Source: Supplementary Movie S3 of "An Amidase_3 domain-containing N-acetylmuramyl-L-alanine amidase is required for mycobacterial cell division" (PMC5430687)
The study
The authors delete the gene for Ami1, a predicted peptidoglycan-cutting amidase, in the rod-shaped bacterium Mycobacterium smegmatis, and compare growth, division and cell wall of the mutant with the wild type, partly by single-cell time-lapse microscopy.

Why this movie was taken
It is the wild-type (mc2 155) reference for movies of the same marker in the mutant. Cells carry DivIVA fused to the fluorescent protein rsEGFP (green); DivIVA is a protein involved in cell elongation and cell shape. The red layer is not explained in the paper; it is probably the transmitted-light image, in which the bacterium first appears dark on red. Bacteria grow in Middlebrook 7H9 medium flowing through a microfluidic device, imaged with a 100x objective. Single panel. The printed clock reads hours:minutes, from 00:00 to 58:15; 234 frames, which fits one frame every 15 min. Scale bar (green) 5 µm.

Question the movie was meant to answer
Where is DivIVA located in wild-type cells as they grow and divide, and does its location change over time?

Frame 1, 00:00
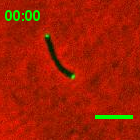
This wild-type *Mycobacterium smegmatis* cell has DivIVA gathered at both of its tips, the sites where mycobacteria build new wall. Unlike *E. coli*, which inserts wall along its sides, mycobacteria are known from other work to elongate from the poles. There DivIVA (also called Wag31) assembles on the strongly curved inner membrane and helps organise the enzymes that make peptidoglycan and the outer envelope layers. At division a septum crosses the cell, DivIVA collects there late, and wall-cutting enzymes then part the daughters, so each inherits one old pole and one new pole. The old pole usually grows faster and carries more DivIVA.

The movie will follow where DivIVA-rsEGFP sits through growth and division, giving a baseline for cells lacking Ami1, an amidase predicted to cut peptidoglycan.

At the start a single curved rod, about 6.5 µm long, carries a compact focus at each end, with only weak signal along its body. The two poles are unequal: the brighter focus is probably the old pole, though one frame cannot show ancestry or growth rate. The cell has no distinct mid-cell band or constriction, so it is probably elongating, with no DivIVA-marked septum yet.

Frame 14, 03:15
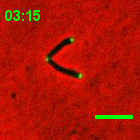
The cell has elongated and divided into two daughters, and DivIVA is now gathering at the poles created between them. The mother first grew from about 6.5 to 7.4 µm by 01:30, keeping both tip foci, with a faint DivIVA spot then appearing near mid-cell, probably at a septum. By 02:15 the rod had bent sharply at that site, and the arms kept folding until they formed a tight V.

This is the V-snapping known from mycobacteria. There, wall-cutting enzymes weaken the division site and wall stress breaks the outer layer, often unevenly, so the remaining side acts as a hinge. Here the daughters still touch at the apex, where DivIVA is clearer at 02:45 and 03:15, after the bend; the two new poles are too close to resolve.

The daughters are unequal, about 4 and 5 µm, and the longer one inherited the brighter pole. That fits a faster-growing old pole but does not prove it.

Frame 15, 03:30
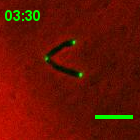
The two daughters are still hinged at their new poles and keep folding together, while DivIVA builds up at the shared apex. The angle between them narrows from about 65° to 56° in 15 min, mostly because the shorter daughter swings inward, and their outer tips come about 0.5 µm closer. This is slow compared with the snap itself, but it keeps the pace of the last half hour, about 8-12° per frame. A still-attached strip of outer wall is therefore probably yielding steadily, perhaps helped by growth at the new poles or by medium flow.

The apex focus is now about twice as strong as at 02:30, while the two outer poles have stayed nearly constant. The transmitted-light background dims in this frame, but the outer poles' DivIVA does not, so the apex gain is real and fits DivIVA collecting on the freshly curved new poles. The focus still cannot be assigned to one daughter or split into two. Both outer poles keep their foci, so each daughter now has DivIVA at or near both ends. Any lengthening, about 0.1 µm per cell, is within measurement error.

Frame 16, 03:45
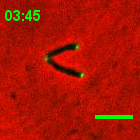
The daughters keep folding together, and the shorter one does nearly all the moving while the longer one holds its direction. The angle between them falls from about 56° to 45°, and their outer poles come roughly 0.6 µm closer. This step is at least as large as the last one, so closure is not slowing. A strip of outer wall probably still hinges the new poles, with further tearing, polar growth or medium flow turning the shorter cell. These causes cannot be separated here.

DivIVA remains at both outer poles and at the shared apex, so the movement has not displaced it. The apex focus is slightly weaker than in the previous frame, but both outer poles dim with it, and its strength stays near 70% of an outer pole's. The new poles therefore keep the DivIVA they have gathered. In other work on *M. smegmatis*, this protein also accumulates gradually at new poles after division, over a couple of hours (PMC6978421). Each daughter may have lengthened by about 0.1 µm, still within measurement error.

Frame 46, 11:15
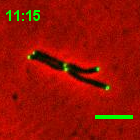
Both daughters have finished folding and gone through a round of polar growth, and each now marks a new division site with DivIVA. Folding was over by 05:00, with the sisters side by side. The apex signal then resolved into two foci, showing that each new pole has its own DivIVA.

By 11:15 the longer daughter has grown from about 5 to 11 µm and the shorter from about 4 to 9 µm. No clear mid-cell focus is visible at 07:30; by 08:45 both have one, and it strengthens afterward without moving to a pole. DivIVA is probably gathering late on membrane curved by a septum. On both sides of these marks the cells lengthen, so old and new poles both grow. In the shorter daughter the two sides gain a similar 1 µm or so; in the longer one the old-pole side gains about 1.5 µm and the new-pole side slightly less, a small advantage for the old pole.

Neither daughter has snapped, although both exceed the mother's 7.4 µm. The sisters' new poles have moved about 0.8 µm apart, suggesting their hinge has loosened or broken.

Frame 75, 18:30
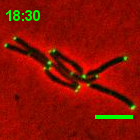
The microcolony has gone through two more rounds of division, and DivIVA keeps the same cycle: septum focus, paired new-pole foci, then a fresh mid-cell focus. By 12:30 the two mid-cell marks have become a cluster of about four foci, each septum evidently having given two new poles. These sisters do not fold into a V as the first pair did. By 13:45 their new poles are sliding past each other, and by 17:15 they overlap by 4-5 µm. Measured from each cell's own septum mark, the new-pole halves gain about 1.5-1.7 µm between 13:45 and 17:15, close to the old-pole halves' 1.7-2 µm. The sliding is therefore driven largely by the new poles' own growth.

New mid-cell foci appear by 13:45 and strengthen, and the next divisions are staggered. One cell has clearly separated by 17:15; another shows paired foci by 18:30; a third bends sharply at a still-single bright focus, probably hinged there. About eight cells or compartments now occupy the field, and summed length has roughly doubled. The outermost old poles never lose DivIVA, and faint mid-cell spots in two cells may mark the next septa.

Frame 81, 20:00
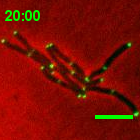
Most cells are now preparing the next division, and DivIVA is appearing at mid-cell while every visible old pole keeps its focus. The faint spot in the outermost cell, only tentative at 18:30, strengthens and persists. New marks emerge in the two cells of the still-open V between about 18:45 and 19:30, then in a cell on the opposite flank, so commitment to septation is staggered by less than an hour or so.

The outermost cell grows from roughly 6.6 to 8 µm and kinks at its DivIVA mark around 19:30. It probably has a septum where the wall is becoming mechanically weaker, but the DivIVA stays single and no gap shows, so I would not call it separated. Pressure from crowded neighbours could also bend it.

The V narrows slowly, from about 115° to 97°, around an unsplit apex focus. Both arms are thus marking new septa while their sister poles still touch, so the next cycle evidently does not wait for sisters to part.

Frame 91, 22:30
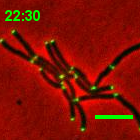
The colony is completing a staggered round of divisions, and DivIVA again passes from septum marks to new poles. In one arm of the V, the mid-cell focus stretches around 21:45 and becomes two foci about 0.5 µm apart, evidently the new poles of sisters sidestepping each other. The flank cell bends increasingly at its DivIVA mark, so a weakened division site is probably hinging there. The outermost cell has lengthened from 8 to at least 10.5 µm and its kink has sharpened to roughly 45°. Its focus is brighter but single, so separation remains unproven, though the first V also hid two poles in one spot.

Two neighbouring poles advance steadily into open space by about 3 and 4.4 µm. In the measurable cells farthest from them, each half gains only about 1.1 µm, so pushing by crowded neighbours probably adds to polar growth. The V closes slowly to about 85°, its apex still unsplit. Old poles that remain in view keep their DivIVA.

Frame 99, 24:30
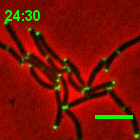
The colony is entering another round: cells born from the last divisions are already marking new septa with DivIVA, while their new poles push past or stay folded against their sisters. Both arms of the V have now divided. In the arm that split around 21:45, the paired foci move from about 0.5 to 1 µm apart. In the other arm the mid-cell focus resolves into two around 22:45, and these part faster, from about 0.5 to 1.5 µm. Its sisters now overlap side by side, so both probably extend from their new poles, with crowding perhaps helping them slide.

Fresh, weak marks appear within about 45 minutes in at least four cells. One lies in the distal sister of the faster-parting arm. Another lies near the middle of the outermost cell's distal half, whose kink sharpens to roughly 75° as the focus there widens. That half, about 7 µm long, is thus behaving as a separate daughter, favouring a hinged, completed division over mere bending.

The V closes to about 68° as its apex signal stretches; this may be two new poles resolving, although a neighbour's DivIVA could contribute. Visible old poles remain marked.

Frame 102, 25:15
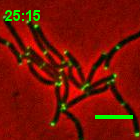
The colony is turning recent septa into separate growing poles while DivIVA builds up at the next division sites. At the outermost cell's sharp kink, the widened focus resolves into two, clear by 25:00 and about 0.65 µm apart at 25:15. Each side now evidently has its own new pole, which strengthens the case for completed division with the sisters still folded together.

Elsewhere the paired new poles keep passing each other: in the later-split V arm their separation grows from about 1.5 to 2 µm, and in the other arm from about 1 to 1.4 µm. Polar extension probably drives this, with neighbours pushing too.

The mid-cell marks in the outermost cells on several flanks persist and some brighten, and faint ones may be starting in both V arms, in the daughters that meet at the apex. The V narrows only slightly, to about 61°, around an elongated apex signal that I still cannot assign to individual poles.

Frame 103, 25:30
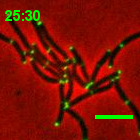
The newest poles keep sliding past each other while the mid-cell DivIVA marks in the outer cells stay single. Nearly the whole field shifts together in this interval, so only distances between cells are informative. In the later-split V arm, the paired foci part from about 2 to 2.1 µm, and in the other arm from about 1.4 to 1.6 µm; two close pairs in the crowded interior also widen slightly. Individually these steps are small, but they share a direction and continue the earlier trend, fitting extension at young poles plus pushing by neighbours.

In the interior, a compact bright DivIVA cluster spreads slightly and its lobes separate better, probably poles of adjacent cells moving apart rather than a loss of DivIVA. One nearby single focus now looks elongated, perhaps a septum resolving into two poles, but one frame cannot show this. At the outermost cell's kink the pair stays about 0.7 µm apart.

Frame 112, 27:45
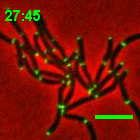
The colony is pushing its young poles apart while the next septa mature. The pair in the later-split V arm separates from about 2.1 to 4.4 µm, roughly 1 µm per hour, and the pair in the other arm from about 1.6 to 3.4 µm. In each arm the apex-side daughter's young pole now projects freely into the medium, so it is extending without a neighbour ahead of it. The outermost cell's pair at the kink widens from 0.7 to about 1.3 µm, so those folded sisters have begun sliding too. Growth at new poles, with neighbours pushing, remains the likeliest cause.

DivIVA strengthens at mid-cell in both V arms, confirming the faint marks I had only suspected, and a new mark appears by about 26:15 in a cell growing away from the lower cluster. These foci stay put and mostly single while the cells lengthen, as expected for septa. On the far left flank, a cell's bend at its mark roughly doubles, to about 50°, as the focus widens; its wall is probably giving way there, though separation is not shown.

At the V's apex, one focus moves clear of the bright cluster. This fits sister poles parting, but other cells' poles crowd there too. Visible old poles keep their DivIVA.

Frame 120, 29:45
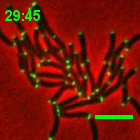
The septa marked in the last round are now becoming pairs of poles across the colony. By 28:45 the DivIVA foci in both V arms, the far-left bent cell and the upper-right cell each resolve into two; the lower-right cell follows by about 29:30. Pairs lie roughly 0.5 to 1.1 µm apart at 29:45, supporting my suspicion that the left cell's bend marked a dividing wall. The lowest cell lags: its bend sharpens from about 45° to 70° around a stretched, still-single focus.

The crowded interior shifts abruptly between 28:30 and 28:45. Folded cells straighten, one pole leaves the V's bright apex cluster, and the lower cluster begins stringing out into separate foci. Slow polar growth alone seems unlikely to do this in 15 min; crowding stress probably built up until attached poles slipped or a hinge tore, though flow could contribute.

DivIVA stays at the poles through this jolt. A new mid-cell focus appears around 29:00 in one straightened cell and strengthens, so septum preparation continues.

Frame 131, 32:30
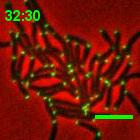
Division sites are now failing mechanically one after another, and sisters part in jumps rather than by gradual sliding. The lagging lowest cell's stretched focus becomes two by 30:45; by 31:00 its daughters are about 1.8 µm apart across open medium, so their last connection evidently broke within one frame. In the upper centre, a nearly straight cell folds between 30:30 and 30:45 at a point with almost no DivIVA beforehand; a focus appears there with the fold and brightens until 32:00, as the corner closes toward a right angle. A sharp fold on the right, between 31:45 and 32:00, likewise starts with barely any DivIVA at its corner and gains it afterward. Stored wall stress released at division sites best explains these jumps, with DivIVA then gathering on the young poles, although crowding could have bent the cells first.

A long lower cell pulls away from its right-hand neighbour and bends by 30:15. At that bend a tight cluster of several foci forms by 31:30, probably poles of parallel cells together with newly split septa; I cannot assign them individually. Meanwhile one interior cell gains a mid-cell DivIVA focus that brightens from about 31:00, so septum preparation continues through the disruption.

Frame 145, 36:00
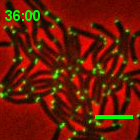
The colony keeps turning septa into separate poles, and crowding now moves whole groups of cells as well as single pairs of sisters. On the left flank a cell's DivIVA mark widens across it and resolves into two foci about 0.4 µm apart by 34:15, just before the cell bends there by 34:45. The bend reaches about 40° and the foci part to roughly 0.9 µm, probably because the wall fails on one side and exposes two new poles. At the far right another cell folds to nearly a right angle by 35:30, with weak DivIVA at the corner.

The tight lower cluster strings out into separate foci, supporting my reading that it held several cells' poles. Other poles converge into a bright interior cluster by 33:45, so clusters here reflect packing as much as DivIVA accumulation.

Two downward-pointing cells on the right advance until their poles meet the cell below. One is only gently curved when a faint DivIVA focus appears along it at 35:00; it then kinks sharply at that focus by 35:30, and the focus persists. That is probably a new septum acting as a weak point under compression, but recruitment of DivIVA to the existing curve is possible.

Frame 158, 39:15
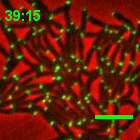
Division sites keep turning into hinges while cells prepare new ones. On the upper flank, a cell already marked at 36:00 bends from a gentle curve to about a right angle between 36:30 and 37:00, then closes more slowly to roughly 60°. Its apex focus stays single, so the wall probably failed on one side and the sisters still touch, with two new poles perhaps unresolved there. In the same 15 min, 36:30 to 36:45, a nearby straight cell also folds, swinging one end out into the medium. Its corner shows no DivIVA until a faint focus appears at 37:15, so a bright DivIVA mark is not needed for a fold.

In a cell of the right interior, a mid-cell mark appears around 37:30, is bright by 38:15 and stays single, as expected for a young septum. The faint focus on the compressed right-hand cell brightens and looks stretched by 38:45. That favours septation over mere recruitment to a bend.

Beside it, another cell is forced into an arch between 37:30 and 38:15, probably by crowding. The neighbouring bundle packs tightly, and DivIVA clusters at its upper edge disperse into separate foci as its ends move apart, so polar growth continues under compression.

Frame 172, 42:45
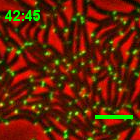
The colony keeps growing in confined space, so its cells push outward as parallel bundles while DivIVA continues to turn septum marks into pairs of poles. In the right interior, a bright mid-cell focus stretches by 41:00 and looks double by 41:30. Its lobes are about 1 µm apart at 42:45, though a neighbour's DivIVA may contribute. Nearby, an already elongated focus resolves into two only at the end, so divisions remain staggered. Two weak neighbouring foci brighten by 41:00 and part from about 0.6 to 1.1 µm, as expected if young poles are accumulating DivIVA and extending.

Below them, the tightly packed bundle opens into distinguishable parallel rods, and the adjacent gap narrows mainly after 42:15, probably through compression and sliding. At the lower-left edge, cells advance roughly 1 µm into open medium and bow into a smooth arch, evidently pushed from inside. In the upper centre, two foci converge from about 1.9 to 0.9 µm, so this brightening cluster partly reflects packing.

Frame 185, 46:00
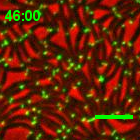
The colony keeps filling its remaining space while young poles move apart and new DivIVA sites form. In the right interior, one pair of foci separates steadily from about 0.9 to 2.3 µm, roughly 0.4 µm per hour. That is slower than the V-arm pair earlier, perhaps because crowding resists extension, although the foci are not certainly sister poles.

Nearby, a weak, elongated DivIVA patch brightens between 43:15 and 44:30 and then stays compact and single. Recruitment to a septum is plausible, but converging poles could add their signals. A faint focus in a neighbouring cell persists from about 43:45 and looks like a thin oblique band by 46:00, probably an early septum seen across the cell. Another focus emerges around 45:00.

Below, two foci merge by about 43:45, then reappear side by side about 0.5 µm apart, probably poles sliding past each other rather than a new division. At the lower-left edge, cells advance another 1 µm or more into the medium, evidently pushed from inside.

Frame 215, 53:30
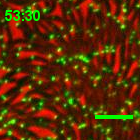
The colony is closing its last spaces and sorting into dense parallel bundles, while DivIVA remains in discrete foci. Cells overrun the open medium at the lower-left edge and the crescent-shaped gap at the lower right by about 49:45, continuing the outward push seen earlier. In the right half, most cells now lie almost side by side. A gap there lengthens and enlarges until about 52:00 and narrows to a slit only at 53:30, probably as growing neighbours first pry it open and then compress it.

Through the centre, a compact DivIVA cluster gives way by 52:15 to a row of foci, which spans about 7 µm at 53:30. This is probably a seam where poles of adjacent bundles meet, perhaps with septa among them, so its brightness need not mean extra DivIVA per cell.

On the left, horizontal cells part after 49:45, opening two slits, so packing is not one-way; bending or sliding under load probably separates them. The cell between the slits carries a focus by 52:15 that stays single, plausibly a young septum. I can no longer trace lineages.

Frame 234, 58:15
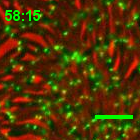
The colony stays jammed, and its cells relieve growth pressure by rotating, bowing and sliding past one another. On the lower left, tilted cells swing toward the horizontal: the oblique gap between them shrinks from about 55:00 and is gone by the end, while an adjacent slit widens until about 56:45, then narrows a little. Upper-left cells bow into arches around curved gaps, as expected when long rods buckle under end-on load. On the right, a slit swells into a teardrop until about 57:30, then thins, so my "closing its last spaces" was too simple; gaps open and close as load shifts.

The central seam breaks up: its left part gathers into a cluster about 3 µm wide, while foci on the right stay strung out. This is probably poles regrouping, not DivIVA build-up. Some foci blur by 58:15, perhaps because cells are pushed out of focus.

Across the movie, DivIVA marks poles persistently and septa late, then stays with the new poles. In this crowd, foci remain discrete, but pole and septum cannot be distinguished reliably.

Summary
*M. smegmatis* elongates from its poles, where DivIVA is known from other work to organise wall synthesis; each division turns a septum into two new poles. Here the founder kept DivIVA at both tips (00:00), gained a faint mid-cell focus by 01:30, and folded into a V by 02:15, after which DivIVA at the apex about doubled by 03:30. The daughters closed side by side by 05:00, and their shared apex signal then resolved into two pole foci. They lengthened and marked new septa by 08:45, and those marks had become paired poles by 12:30. From 13:45 to 17:15 new poles grew almost as fast as old ones.

Later rounds repeated this with staggered timing. Some sisters slid past each other; others folded or parted within one 15-min frame (30:30 to 30:45, 30:45 to 31:00, 36:30 to 36:45), which fits sudden wall failure, probably helped by crowding and flow. Between 28:30 and 28:45 the crowded interior shifted abruptly. From about 36:00 growth increasingly drove collective pushing, and by 46:00 to 58:15 dense bundles bowed, slid and opened and closed gaps. DivIVA stayed in discrete foci, but lineages could no longer be followed.

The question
DivIVA sits at both poles throughout growth, usually appears at mid-cell in longer cells before they visibly divide, and stays with the two new poles. Its location therefore changes in a repeating cycle: the poles remain marked while septal DivIVA comes and goes as a mid-cell signal. The movie answers this clearly for isolated cells and early generations: 00:00 shows two polar foci, 07:30 to 08:45 the mid-cell focus appearing, 11:15 to 12:30 its conversion to paired poles, and 18:30 to 29:45 repeats. A mid-cell focus lasted about 4 h before pairing in the first daughters and 2.5-3.5 h in the V's arms, against 69 min on average in another microfluidic study (PMC10714820). The movie answers only partly after about 36:00, when poles and septa overlap. It does not show when the septum itself forms, because no membrane or wall marker is present, nor whether old poles reliably carry more DivIVA.

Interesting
First, sisters can stay joined into the next cycle. The V's apex was a single focus from 18:30 until about 23:15, yet both arms marked new septa by about 19:30 and had turned them into paired poles by 21:45 and 22:45. A further division may not require outer-wall separation. I am moderately confident; unresolved poles could mimic a single focus. Membrane and wall dyes, with super-resolution imaging, would test this.

Second, growth is slow. Summed cell length took about 6-7 h to double (roughly 11.5 µm at 05:00, 21.5 at 11:15, 50 at 18:30). Untagged wild type in the same study's Movie S1 doubles in about 4 h, and other work reports 3.6 h between divisions at 37 °C (PMC6978421). The fusion or fluorescence light may slow the cells, though temperature could also differ between runs. The slowness is fairly certain, its cause unknown. Compare untagged cells, light doses and temperatures in the same device.

Third, some cells fold before much DivIVA is visible at the hinge. In the upper centre (30:45), on the right (32:00) and on the upper flank (36:45), little or no focus preceded the fold, and one appeared or brightened afterward; the founder had only a faint one. Other cells carried septal foci for hours before parting. DivIVA accumulation may thus follow exposure of the new poles rather than prepare the break. My confidence is moderate: crowding could have bent later cells first. Image DivIVA together with a septum marker, and bend non-dividing cells in curved microchannels.

